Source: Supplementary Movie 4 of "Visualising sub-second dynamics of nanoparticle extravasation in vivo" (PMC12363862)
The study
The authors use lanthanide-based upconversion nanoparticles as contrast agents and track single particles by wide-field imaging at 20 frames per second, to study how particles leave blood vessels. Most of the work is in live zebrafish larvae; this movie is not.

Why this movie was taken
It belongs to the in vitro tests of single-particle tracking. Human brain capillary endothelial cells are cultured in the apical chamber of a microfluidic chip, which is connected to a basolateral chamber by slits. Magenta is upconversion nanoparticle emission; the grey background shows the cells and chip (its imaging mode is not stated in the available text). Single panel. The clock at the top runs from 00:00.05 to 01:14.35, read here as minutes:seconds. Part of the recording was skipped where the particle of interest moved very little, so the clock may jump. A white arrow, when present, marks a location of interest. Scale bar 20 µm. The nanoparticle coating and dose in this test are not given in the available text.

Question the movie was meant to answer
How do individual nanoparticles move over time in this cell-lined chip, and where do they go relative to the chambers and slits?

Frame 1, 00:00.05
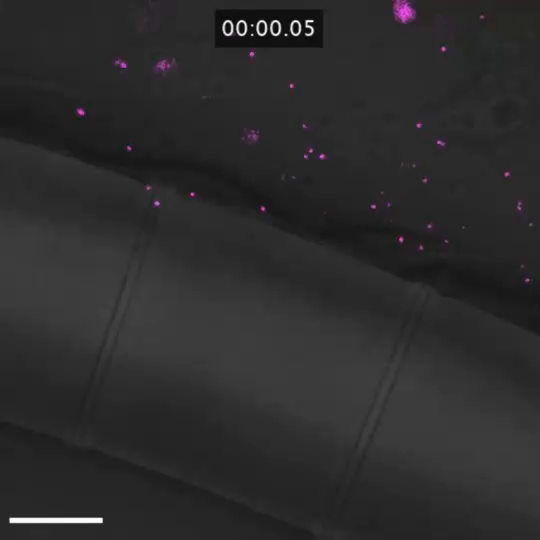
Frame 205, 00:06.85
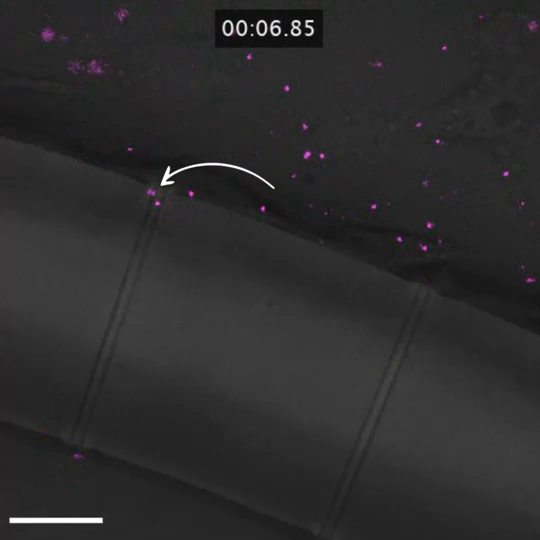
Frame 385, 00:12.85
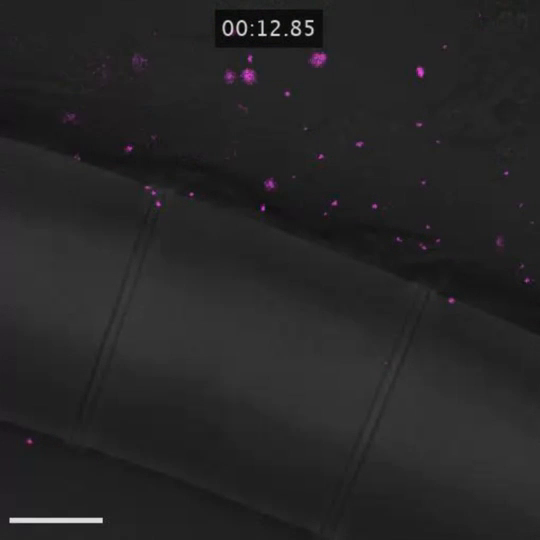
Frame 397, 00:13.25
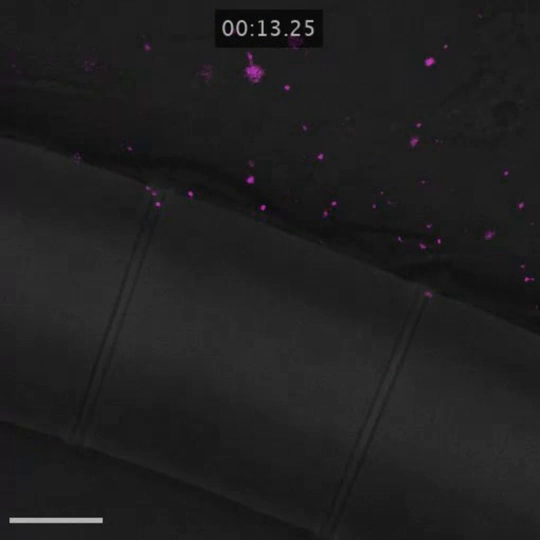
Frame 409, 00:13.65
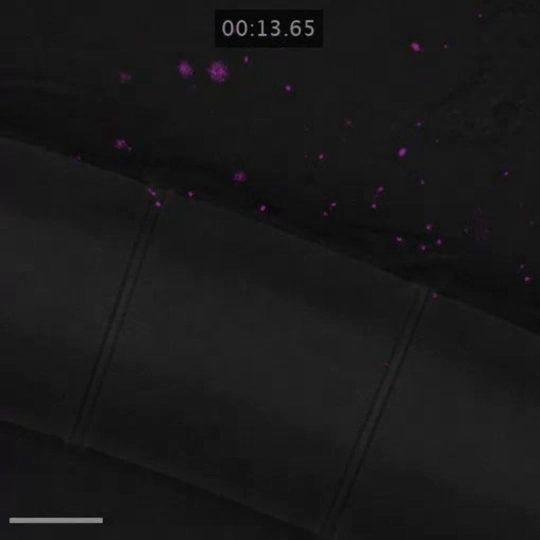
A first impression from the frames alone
Three held nanoparticles appear to converge into one brighter spot on a cell. Seen: in the first seconds three restrained compact spots lie within about 3.5 µm. By 00:36–00:42 two are distinct, about 1.6–1.8 µm apart. They are about 1 µm apart at 00:43–00:48. By 01:03 one broad, brighter spot sits there and persists to the end. The site itself creeps about 1.5 µm over the movie, while the second-slit far-edge site stays within one pixel. The notes do not report this. Known: endothelial cells cluster ligands on the membrane, and endosomes carrying separate cargo can fuse. Inference: slow convergence of restrained particles suits receptor clustering, coated-pit gathering or endosome fusion better than adsorption to bare plastic. It could be the first hint of cell-active handling in this movie. Doubts: the 20.6 s cut interrupts identity, one member may have left or defocused, and brightening may be a focus change.

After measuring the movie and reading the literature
Nearby particles drift into one blurred spot
On cultured brain endothelial cells, two slowly shifting nanoparticle spots came too close to tell apart, much as an earlier pair at the same site had done before separating again, so the movie cannot show that the cell gathered or fused them.

What cannot be tested comes first. The movie has no endosome, pit or membrane label, no fixed, cold or cell-free control, and a 20-second cut. No cause can be assigned. The counted event is one site in one movie.

The core observation is real: three compact spots within 3.5 µm at the start, one broad bright spot at the end. The story of three members steadily converging is not. In the first twelve seconds the left pair, 1.79 µm apart, closes to 0.5–0.8 µm and then separates to about 2 µm while dimming. After the cut two spots of unknown identity start 1.65–1.80 µm apart, remain mostly 1.3–1.7 µm apart until about 00:54, and become unresolvable from about 01:03. So 2 of 2 pairs that began this close overlapped, and 1 of the 2 came apart again. Elsewhere 0 of 4 followable close pairs merged, though they began at 3.0–3.7 µm.

Both late members are probably still present. Relative to the neighbour median, the cluster's total is 1.56 while apart and 1.71 when overlapped, and the final spot outshines 8 of 8 neighbours. The brightening is not special: 1.71-fold, equal to the neighbour median, which itself ranges from 1.02 to 2.73. A focus change is a likely contributor (inference).

Nor is the amount of movement unusual. Eight neighbouring held spots crept 0.4–0.94 µm in differing directions, and unrelated pairs shifted relative to one another by a median of 1.01 µm. Because one spot is about 1.1 µm wide, 'merged' means only closer than about 0.7–0.9 µm. Some evidence runs the other way: undirected steps of that size give such an overlap in only 4–13% of cases, both overlaps fell at one site, and the second lasted at least 11 s. I keep independent creep as the leading reading at about 55%, and cell-driven gathering at about 25%.

The creep argues against particles fixed to rigid plastic, but it applies to every neighbour measured and says nothing specific about receptors, pits or endosomes.

All three other movies are zebrafish and cannot test this. The source text read, the supplement, and Supplementary Fig. 9 do not mention merging. Lasting and transient merging of nanoparticle spots in cells was described with gold probes that sense contact within about 50 nm (PMC5460036). Only the setting would be new here, and merging is not established. Low interest.

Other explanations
1. Cell-driven gathering (endosome fusion, or one pit or receptor cluster): about 25%.
For: conserved two-particle brightness, overlap to the end, both overlaps at one site, low chance rate, living hCMEC/D3 cells under culture conditions, known vesicle merging.
Against: no label, resolution about 1 µm, ordinary amount of motion, and the A–B pair came apart.

2. One member left or defocused while the other brightened, or a new particle landed: about 15%.
For: the upper-left member is very dim at 00:45 and 00:54–00:55. A bright mobile particle crosses the site at frames 1057–1072, after which the spot is somewhat brighter. The sum test is loose because neighbour gains range 1.02–2.73.
Against: the faint second member reappears at frames 1078–1138 and tracks inwards; the normalised sum does not fall to one particle.

3. Drift, warping, compression or display scaling: about 5%.
For: 2 px colour blocks, the 20 s cut, possible still background.
Against: neighbours do not share the pair's closing motion, and their displacements differ in direction.

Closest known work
Nearest: PMC5460036 (passages read), gold nanoparticles in live cells. 'Chase and merge' (two spots become one for over 4 min, attributed to early-endosome fusion, with a colour change showing contact within about 50 nm) and 'kiss and run' (transient merge, then separation). Same: spots merging, and a merge-and-split. Different: gold with a sub-50 nm readout along microtubules; here only overlap below about 0.7 µm. What is left as new is only the setting (upconversion particles on brain endothelial cells in a chip), and merging is not established there.
PMC5940692 (passages read): quantum dots in cells, brightness used to count particles per cluster. Same: brightness logic. Different: calibrated raw data.
PMC6471022 (passages read): review of upconversion particle tracking, vesicles followed for 6 h. Same: probe class. Different: no such merging in the passages read.
PMC12363862 (source): single-particle dynamics, no merging.
PMC9982592 (listing only, a check, not opened): vesicle tracking in endothelial cells.

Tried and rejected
Withdrawn: an earlier draft took the slight re-elongation of the final spot in the last 3–4 s (2.96/2.36 px, about 45–50°) as a hint of two separate emitters. A neighbour, n371, shows similar elongation on a similar axis, and n192 and n155 are elongated too, so it is not evidence.
Two-Gaussian splitting of the final spot: single neighbours also give fitted separations of 0.3–0.98 µm, so separations below about 0.7 µm, and cautiously below 0.9, are treated as unresolved.
Background registration: slits stable to about 0.3 px, but the apical and near-site regions gave meaningless shifts (up to -71 px) and were discarded; an earlier attempt crashed.
Two seeds (slit2, n150s) failed to lock on and were excluded.
Jitter of the final spot (0.067 µm) lies within the neighbour range 0.062–0.137 µm: uninformative.
Close-pair census: two or more further pairs were lost from tracking and not counted; one double detection was ignored.
No near-duplicate frames among the kept ones.
Matching members across the cut by brightness: not possible, since most spots change brightness across it.

